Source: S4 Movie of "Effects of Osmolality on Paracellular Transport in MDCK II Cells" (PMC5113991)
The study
The authors change the salt concentration and osmolality of the solution on the apical or basal side of cultured epithelial sheets of MDCK II (dog kidney) cells, measure ion permeability between the cells, and examine cell-cell contacts by light and electron microscopy.

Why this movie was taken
It is the osmotically balanced comparison for movies of the same cell line under apical hyposmolality. A stable MDCK II clone expresses Lifeact tagged with the fluorescent protein Venus, which marks F-actin (shown in grey, brighter where there is more signal). Cells were grown for 6 days on the reverse side of a Transwell filter. Just before filming, the apical NaCl was halved and sucrose was added to keep the osmolality unchanged ('apical isosmotic' condition). Single panel, fluorescence microscope with a 60× lens and CCD camera, 37°C, one frame every 30 s for 30 min (61 frames); the printed clock runs from 00:00 to 00:30, apparently hours:minutes. No scale bar is shown.

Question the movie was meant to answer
How does the F-actin signal, including at cell-cell contacts, behave over 30 min when apical NaCl is lowered but osmolality is kept balanced?

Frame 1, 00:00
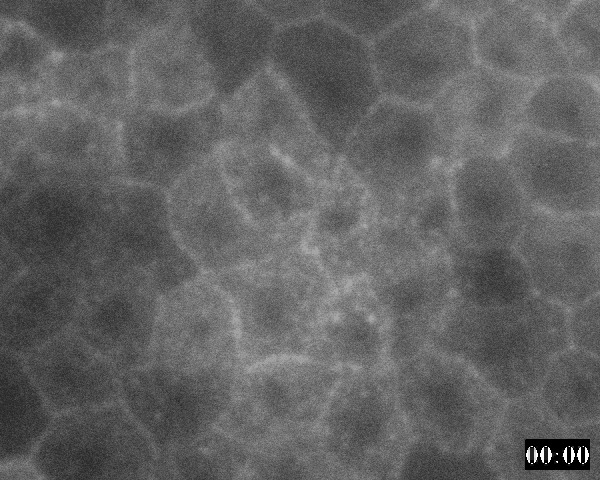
These MDCK II cells form a kidney-type epithelial sheet that separates an apical from a basal compartment. In such sheets, tight junctions seal neighbours together near the apical surface, and their scaffold proteins connect to a belt of F-actin that steadies the contact and can tighten or remodel it. Claudin pores in the junctions, notably claudin-2 in this line, let small cations such as Na⁺ pass between cells. Halving apical NaCl sets up an ion gradient across this pathway, while the added sucrose should remove most of the osmotic drive for water to enter the cells from the apical side. The movie therefore tests whether low salt alone, without hyposmotic stress, reorganises actin.

At 00:00 the sheet is confluent: Lifeact-Venus outlines closely packed polygonal cells with no visible gaps. Junctional F-actin is only modestly brighter than the cell interiors and uneven, with clear borders at the periphery and less distinct ones among the central cells, where small foci and a thicker curved border stand out. The foci could be microvillar clusters or local actin accumulations. Differences in overall brightness probably reflect reporter expression, and out-of-focus light blurs the borders. Filming began after the solution change, so this frame is an early reference rather than an untreated baseline.

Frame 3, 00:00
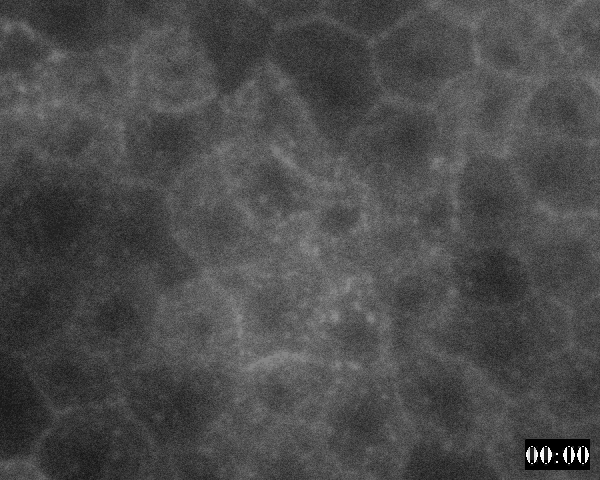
The sheet keeps its architecture through these first moments in low apical NaCl. Neighbours stay in contact, their vertices hold position, and no cell visibly rounds, swells sideways or pulls away, as expected if sucrose has removed most of the osmotic drive for water entry.

Lifeact-Venus dims across cell interiors and borders alike, and many peripheral junction outlines become faint, while the thick curved border and the foci among the central cells persist in place. A loss this widespread, over a minute or less and with unchanged cell outlines, probably reflects photobleaching plus a small focus shift away from the junctional belt, rather than F-actin disassembly. A slight change in cell height or filter position could cause that shift, and some real loss of junctional actin cannot be excluded. The lasting foci are at least not fleeting actin bursts, though this does not settle whether they are microvillar clusters.

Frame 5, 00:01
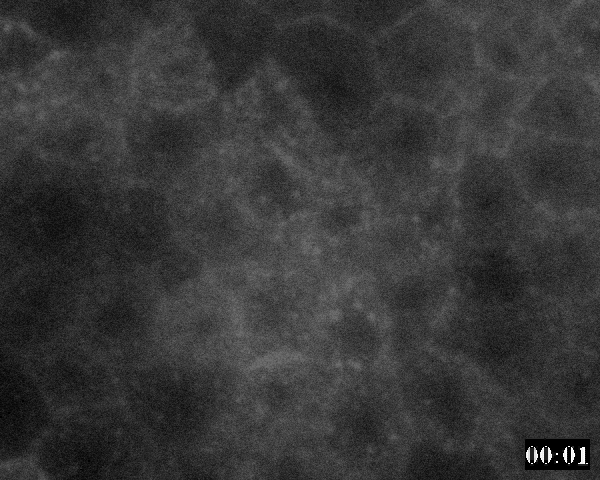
The sheet still holds its cell packing about a minute into filming. The polygonal cells keep their neighbours and vertices, with no visible doming, gaps or contraction along a shared edge. In other epithelia, junctional actin filaments turn over within seconds to minutes, so a lasting pattern would mean assembly and loss are roughly balanced rather than that the filaments are static. Low apical NaCl has therefore triggered no obvious contractile response so far.

Lifeact-Venus keeps dimming across cells and borders together. The borders also soften: the thick curved one between central cells looks broader and more diffuse, without shortening or moving, and several peripheral outlines nearly disappear. Bleaching alone would dim a border without blurring it, so the focal plane is probably also drifting off the junctional belt. Gradual thinning of that belt remains possible, but fading is not evidence for it. Several foci around one central cell stay in place, which fits anchored cortical actin better than mobile vesicles.

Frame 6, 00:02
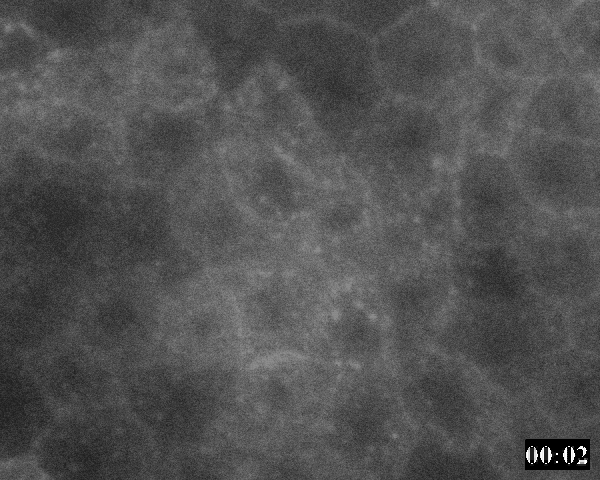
The sheet shows no structural response two minutes into low apical NaCl. Cells keep their neighbours and vertices, and the thick curved border and the foci around the lower central cell stay where they were, with no sign of swelling, gaping or edge contraction.

Lifeact-Venus brightens over borders, interiors and even the darkest cells by nearly the same amount, all within half a minute. The contacts do not regain what they had lost: their contrast against the neighbouring cytoplasm rises by less than a tenth, and the faint peripheral outlines stay faint. A burst of actin assembly should favour contacts, and refocusing should sharpen them, so a step in illumination or camera background is the likelier cause. It leaves the earlier fade unexplained: bleaching, defocus or real thinning of the junctional belt could each have weakened the contacts. The pattern of the F-actin network is therefore better evidence than its brightness, and that pattern has not been visibly reorganised.

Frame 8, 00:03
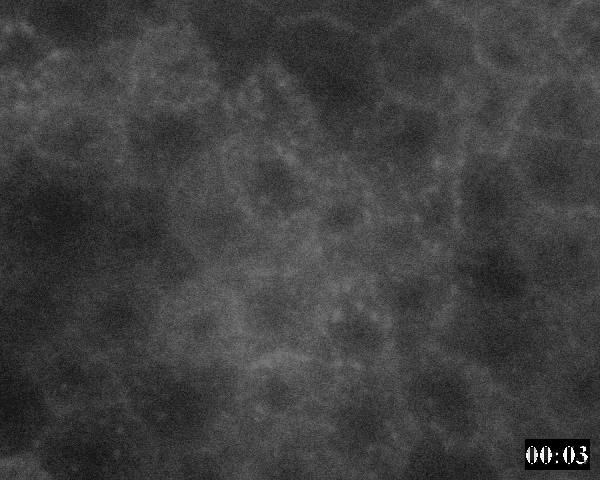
The sheet makes no visible structural response in this minute: cells keep their neighbours and vertices, and none swells, domes or pulls in an edge. Lifeact-Venus fades again across borders, interiors and the darkest cells together. It falls gradually, at much the same pace as before the sudden brightening, so the jump interrupted a continuing decline rather than reversing it. Bleaching of the reporter, or of background fluorescence, is a simple cause; junctional actin repeatedly disassembling and rebuilding is not needed.

The contacts lose a little more contrast against the cell interiors, and the thick curved border and the foci beside the lower central cell weaken without moving. Not every contact weakens equally: one thin border between two peripheral cells remains traceable as a fine line. Neighbouring junctional belts probably lie at slightly different heights, so each can pass out of focus separately. Slow thinning of some belts would look similar. Low salt with balanced osmolality has still produced no clear actin remodelling.

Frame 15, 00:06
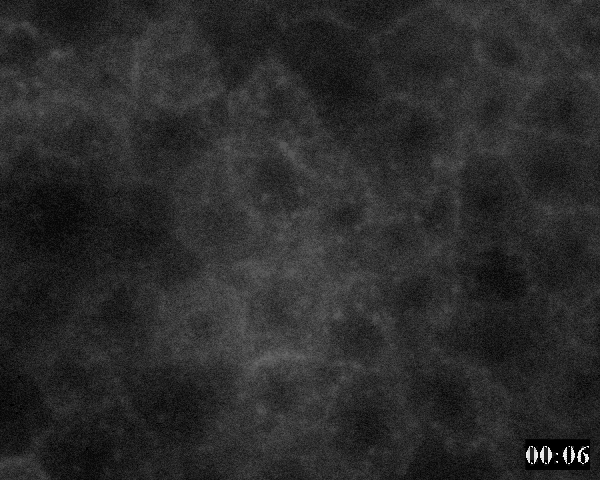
The sheet keeps its architecture through six minutes of low apical NaCl: cells hold their neighbours and vertices, and none visibly swells, gapes or pulls in an edge. The halved salt should still favour Na⁺ leaving the basal side through claudin pores, but such a flux need not move the cytoskeleton, and with osmolality balanced there should be little water entry to stretch the cortex.

Lifeact-Venus jumps sheet-wide around 00:04, then falls below its 00:03 level, with the darkest cells following. The jump is too sudden and even for actin assembly; the slower fall after it is losing pace, as bleaching would.

The contacts have meanwhile stopped weakening. The thick curved border holds its contrast, the junctional segment beside the upper central cell regains some of its own, and the foci around the lower central cell persist. Most peripheral outlines and the upper central cell's opposite flank remain much fainter than at the start, which could mean defocus or a thinner belt.

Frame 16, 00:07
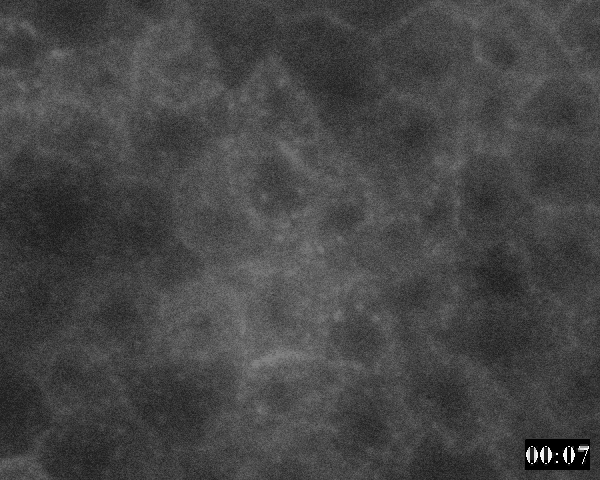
The junctional actin network keeps its layout into the seventh minute, and the cells still hold their neighbours and vertices without swelling, gaping or edge contraction. Lifeact-Venus brightens across borders, interiors and the darkest cells together within half a minute, as it did at 00:02 and 00:04. Contacts and foci gain only a small, shared increase in contrast, so neither selective actin assembly nor a shift in focus explains it; a step in illumination or camera background fits better.

The foci around the lower central cell, the curved border and the segment beside the upper central cell all keep their sites and their relative strength. Their persistence through the preceding minutes argues against mobile vesicles and suggests anchored cortical actin, though its filaments could still be turning over. Low salt with balanced osmolality has still caused no clear remodelling of the contacts.

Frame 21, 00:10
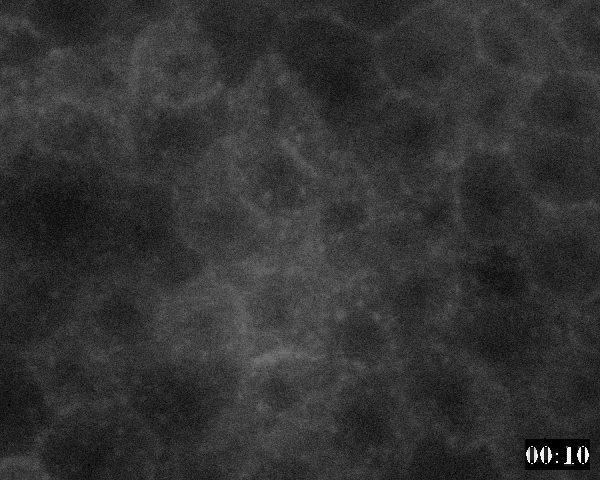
The cells maintain a continuous junctional actin network ten minutes into low apical NaCl, still with the same neighbours and vertices and no visible swelling, gaping or edge shortening. Lifeact-Venus brightens sheet-wide near 00:09, then drops within about half a minute, the darkest cells included, too uniformly to suggest actin turnover.

Beneath those jumps the contacts begin a slight recovery. The belt along one flank of the bright cell above the thick border and a few peripheral outlines become a little easier to trace, while the thick border and the segment beside the upper central cell hold steady. Brightness and contact clarity therefore vary separately, so illumination or camera background probably causes the jumps. The slow gain at contacts could be belts nearing the focal plane or modest actin recruitment, and would need to persist to be convincing. The foci around the lower central cell keep their places and strength, again fitting anchored cortical actin.

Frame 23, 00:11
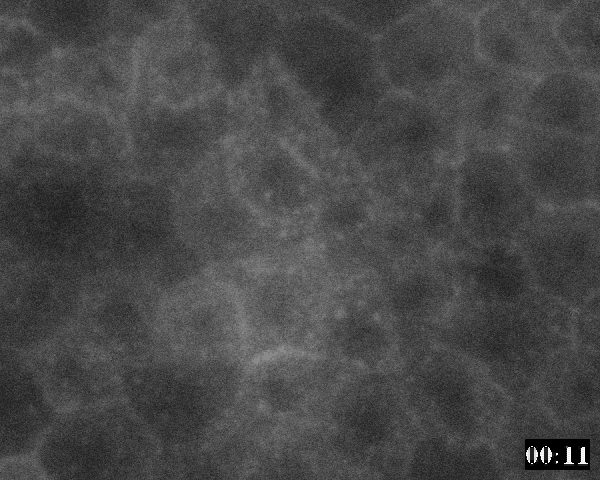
The junctional F-actin belts persist into the eleventh minute of low apical NaCl, and cells keep their neighbours and vertices without visible swelling, gaping or edge shortening. Lifeact-Venus dims slightly, then rises within about half a minute across borders, interiors and the darkest cells together, too evenly for actin assembly at particular sites.

The peripheral contacts that became traceable by 00:10 stay traceable through both the dimming and the rise, and more outlines emerge along existing cell edges. This meets part of the persistence test set earlier for actin recruitment, but interiors brighten too, so borders gain little relative to them. More likely, the focal plane now lies near these belts while illumination or background varies. The thick curved border and the foci around the lower central cell also hold their places, which suggests that the actin network remains anchored, with no clear contractile response to low salt under balanced osmolality.

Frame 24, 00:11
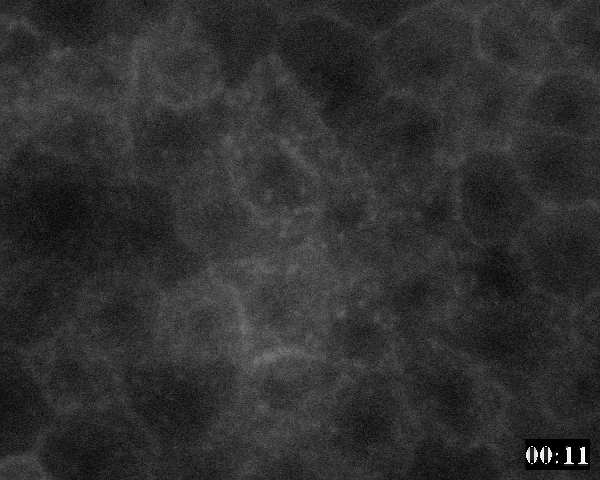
The epithelial sheet shows no structural response over this half-minute: cells keep their neighbours and vertices, and no contact visibly opens, shortens or bows. Lifeact-Venus falls across borders, interiors and the darkest cells together, undoing the previous rise. Coordinated F-actin loss and regain at this pace, without any shape change, is unlikely, so a step in illumination or camera background is the probable cause.

The contacts lose only a little contrast while the sheet darkens. The belt along the side of the bright central cell, just above the thick curved border, looks crisper against its darker surroundings, and some peripheral outlines look softer, but these differences are no larger than the noise between successive frames. They show neither actin moving between contacts nor belts trading places in focus. The useful evidence is the steady one: the flank belt, thick border and foci keep their sites through an up-and-down swing in brightness, as anchored actin should.

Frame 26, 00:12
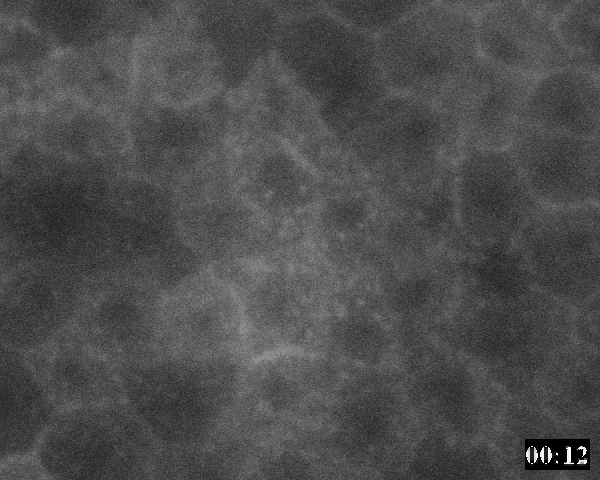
The sheet stays mechanically quiet into the thirteenth minute of low apical NaCl: cells keep their neighbours and vertices, and no contact opens, shortens or bows. The thick curved border is informative here. A bent contact usually reflects uneven pressure or cortical tension between neighbours, so its steady length and curvature over this minute suggest that the balance has not visibly shifted, as expected if the added sucrose is limiting water entry.

Lifeact-Venus changes little at first, then rises within about half a minute across borders, interiors and the darkest cells. The added signal veils the foci around the central cells rather than strengthening them, so it probably reflects illumination or camera background, not new F-actin. Several outlines, including the upper part of the bright central cell's far flank, are slightly easier to trace along existing edges, continuing the slow gain in contact clarity. Without a focus reference, that gain remains weak evidence for actin recruitment.

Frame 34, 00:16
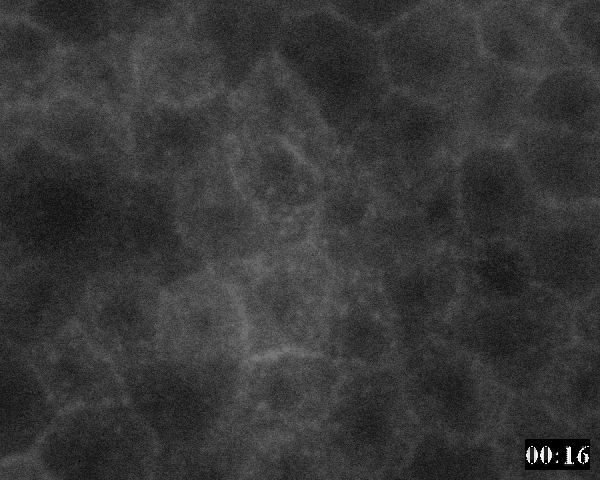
The sheet remains structurally quiet past the halfway point of filming. Cells keep their neighbours and vertices, and no contact visibly opens, shortens or bows. In isolated rat collecting duct, hypotonic swelling is complete within seconds [PMC2809319], so quiet minutes here mainly argue against slower actin remodelling; swelling before filming would be missed.

The upper central cell regains its F-actin perimeter. The beaded line along the flank opposite its bright segment, visible at 00:00 but faint since about 00:02, is easier to trace from about 00:14, so the segment is one side of a junctional ring that was there from the start. The far flank of the bright cell above the thick border and several peripheral outlines also strengthen. This shared, slow recovery fits belts returning toward the focal plane better than local recruitment, though gradual rebuilding of thinned belts would look similar. One of two small foci inside the upper central cell, faint since about 00:08, clears again. The thick border keeps nearly the same curvature. Lifeact-Venus dims sheet-wide, mostly after 00:14.

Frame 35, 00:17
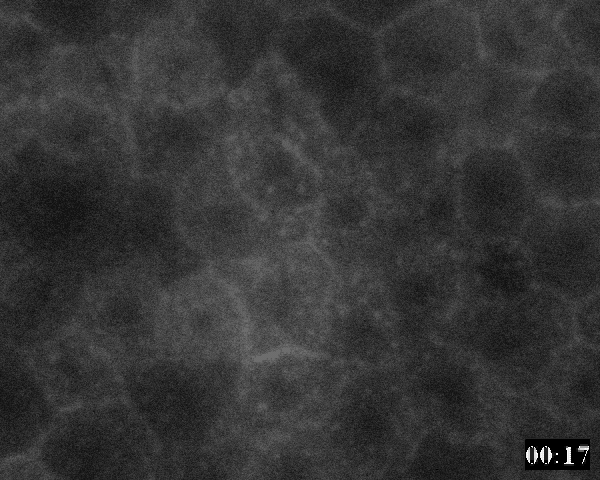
The sheet still shows no structural response at 17 minutes in low apical NaCl: cells keep their neighbours and vertices, and no contact opens or shortens. The thick curved border keeps its end points and the height of its arch, so there is no sign of a local pull on that junction.

Lifeact-Venus dims very slightly overall, and the F-actin pattern does not change beyond frame-to-frame noise. The upper central cell keeps both the beaded flank regained over the last minutes and its bright opposite segment, with two small foci inside the ring. The thin curved belt along one flank of the cell above the thick border also holds its strength. The steady ring fits a lasting junctional belt that is again close to focus, rather than a brief flare of assembly. The foci inside it may be apical actin clusters such as microvilli, but nothing here identifies them.

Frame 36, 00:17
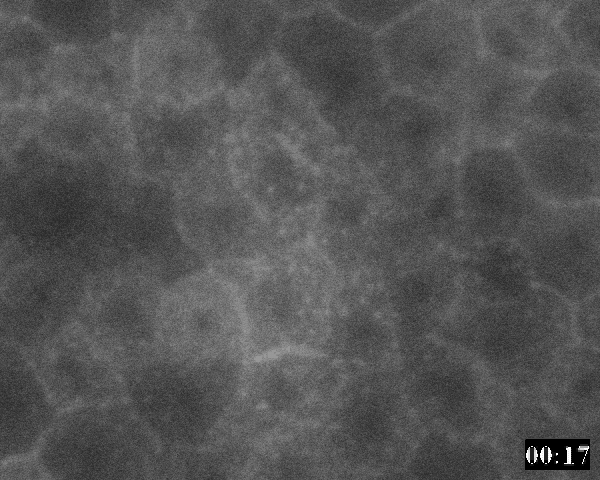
The sheet still makes no structural response in this half-minute: cells keep their neighbours and vertices, and the thick curved border keeps its end points and arch without bending further. Lifeact-Venus rises abruptly across borders, interiors and the darkest cells together, again too evenly for actin assembly at particular sites.

The contacts gain about a tenth in contrast, central and peripheral alike, while the overall signal rises by more than half. The junctional segment of the upper central cell, its opposite flank, the thin flank belt above the thick border and many peripheral outlines all keep their paths, with no clear exchange between them. A shift in focus should have favoured belts at one height over another, so a step in illumination or camera background is the better explanation. The upper central cell's two inner foci also remain. F-actin at the contacts has therefore not visibly responded to low salt in this interval.

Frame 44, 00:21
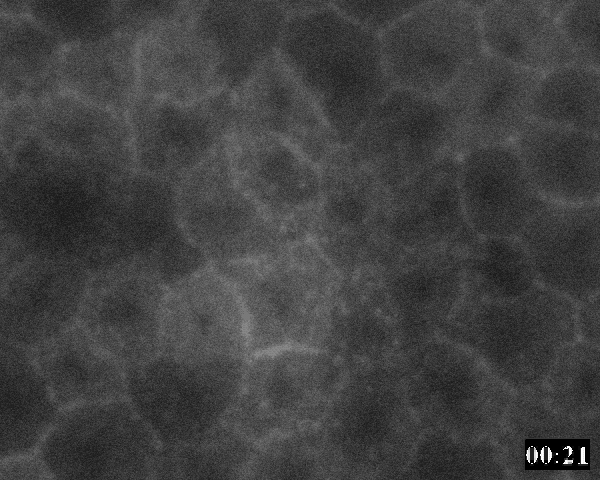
The cells keep their junctional actin framework at 21 minutes in low apical NaCl: neighbours and vertices are retained, and no contact opens or breaks. The thick curved border flattens very slightly, its end beside the flank belt edging toward the bright cell above. Easing of unequal pressure across that contact could do this, but so could a small focus change.

Lifeact-Venus dims sheet-wide, mostly after about 00:19, while contacts stand out better against darker interiors. The thin flank belt above the thick border strengthens along its existing path, as do the bright cell's upper far flank, the perimeter of the upper central cell and many peripheral outlines. One focus inside the upper central cell weakens; foci around the lower central cell change little. In MDCK cells, microvilli project above the junctional belt, so the focal plane may have moved toward the contacts. Because many contacts gain together while the sheet dims, optics is likelier than recruitment, but a slow sheet-wide thickening of the belt cannot be excluded.

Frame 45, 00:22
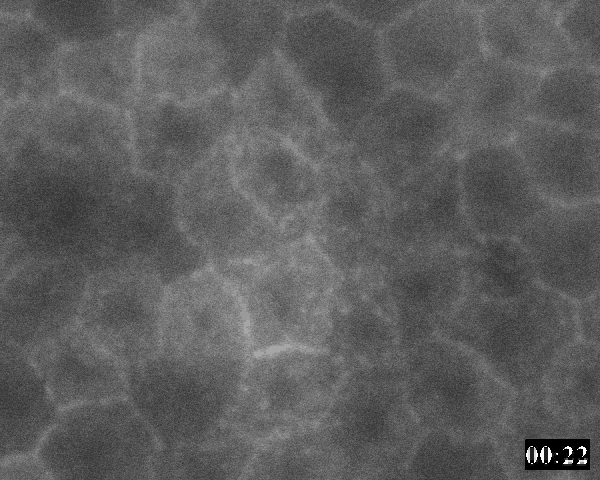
The sheet stays structurally stable at 22 minutes in low apical NaCl: cells keep their neighbours and vertices, and no contact opens, shortens or bows. Lifeact-Venus jumps across borders, interiors and the darkest cells together, again too evenly for actin assembly at particular sites. The jump resembles the earlier ones and adds less than a tenth to contact contrast, so it says little about how much of the preceding fade was bleaching.

The perimeter of the upper central cell, the thick curved border and many peripheral belts stay traceable despite the brighter interiors. Their clarity at 00:21 was therefore not just a matter of less haze; the focal plane probably lies near the junctions, or the belts themselves have strengthened since the early minutes. Near the lower end of the upper central cell, separate foci persist beside the ring; some may belong to the junction rather than to microvilli, but one noisy frame cannot show that.

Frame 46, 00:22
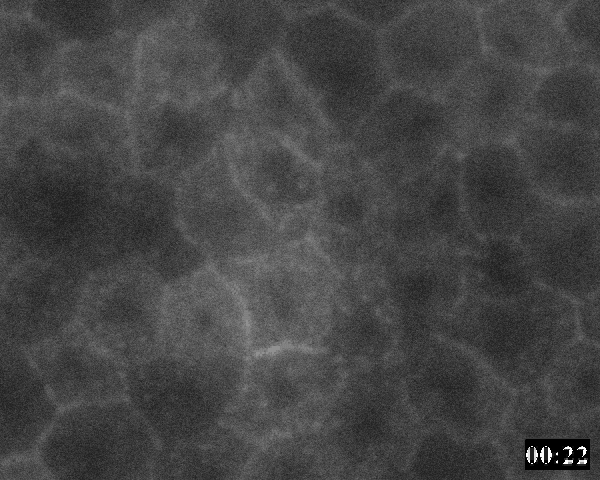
The sheet makes no structural response over this half-minute: cells keep their neighbours and vertices, and the thick curved border does not change shape. Lifeact-Venus falls across borders, interiors and the darkest cells together, undoing the rise just before it. Junctional actin is unlikely to be lost and regained at this pace without any change in cell shape or in the pattern of contacts, so illumination or camera background remains the probable cause.

The flank belt above the thick border dims but keeps its full path, and the contact running on below their shared vertex stays faintly traceable. The belts therefore still look continuous across this junction, with no sign of a break. The bright cell's upper far flank also remains, as do the two foci inside the upper central cell, which have not appeared or vanished with the change in brightness. Persistent foci fit anchored apical actin clusters, such as microvilli, better than brief bursts of assembly.

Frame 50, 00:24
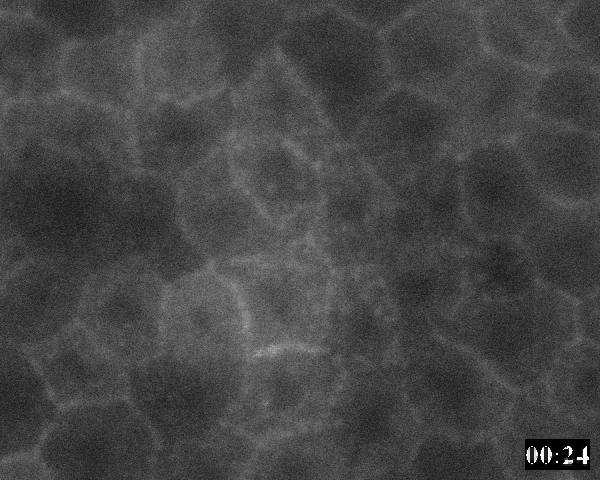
The sheet keeps its structure at 24 minutes in low apical NaCl: cells retain their neighbours and vertices, and no cell visibly swells or pulls in an edge. The thick curved border holds its shape over these two minutes.

The bright cell above the thick border keeps a faint far flank, opposite the flank belt. It has been traceable since about 00:16 and is no stronger now, so the thick border and flank belt are probably the brightest sides of one junctional F-actin ring. Each contact holds actin from both neighbours, and this far flank faces dimmer cells, so lower Lifeact-Venus expression there may partly explain its weak signal. The upper central cell's ring clears along the lower part of one side, approaching a V at its lower end, while its two inner foci persist. One side of a peripheral cell sharpens slightly too. Focus moving toward these belts fits better than new actin assembly, though slight local recruitment cannot be excluded.

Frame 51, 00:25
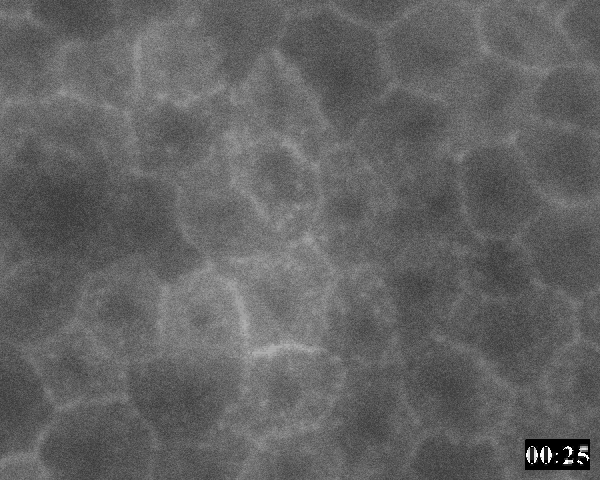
The sheet keeps its architecture at 25 minutes in low apical NaCl: cells hold their neighbours and vertices, and no contact opens, shortens or bows. Lifeact-Venus rises abruptly across borders, interiors and the darkest cells together, again too evenly for actin assembly at particular sites.

The contacts barely change contrast against this brighter background. The bright central cell's far flank remains traceable, which supports the single junctional ring proposed in the last note, and the flank belt and thick curved border hold their strength. A faint outline also runs on from the thick border around the cell below it; it was visible at 00:00, faded with the other contacts, and has slowly recovered. The thick border is therefore probably a shared, brighter side of two cells' rings rather than an isolated actin cable. Steady contrast during the jump points to illumination or camera background, and gives no sign of new junctional recruitment or contraction in this half-minute.

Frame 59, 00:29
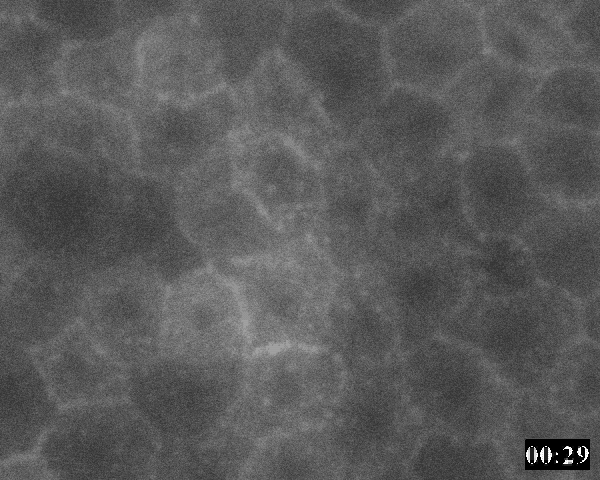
The sheet nears the end of filming with its network intact: at 29 minutes in low apical NaCl, cells keep their neighbours and vertices, and no contact opens or clearly shortens. The thick curved border of the bright central cell is now visibly flatter than in the first minutes, its end beside the flank belt having edged slightly further toward the bright cell. Pressure between the two cells may have evened out, though a changed focal height could alter the outline too.

Lifeact-Venus dims modestly sheet-wide. The thick border, flank belt and far flank of the bright cell lose contrast, while one arm of the V at the lower end of the upper central cell and a few peripheral outlines gain it. The far flank's clarity has not lasted, which weakens the case for actin recruitment there. The two foci inside the upper central cell persist throughout. Opposite changes in different contacts fit a slight tilt or shift of the focal plane, although local actin turnover could look similar.

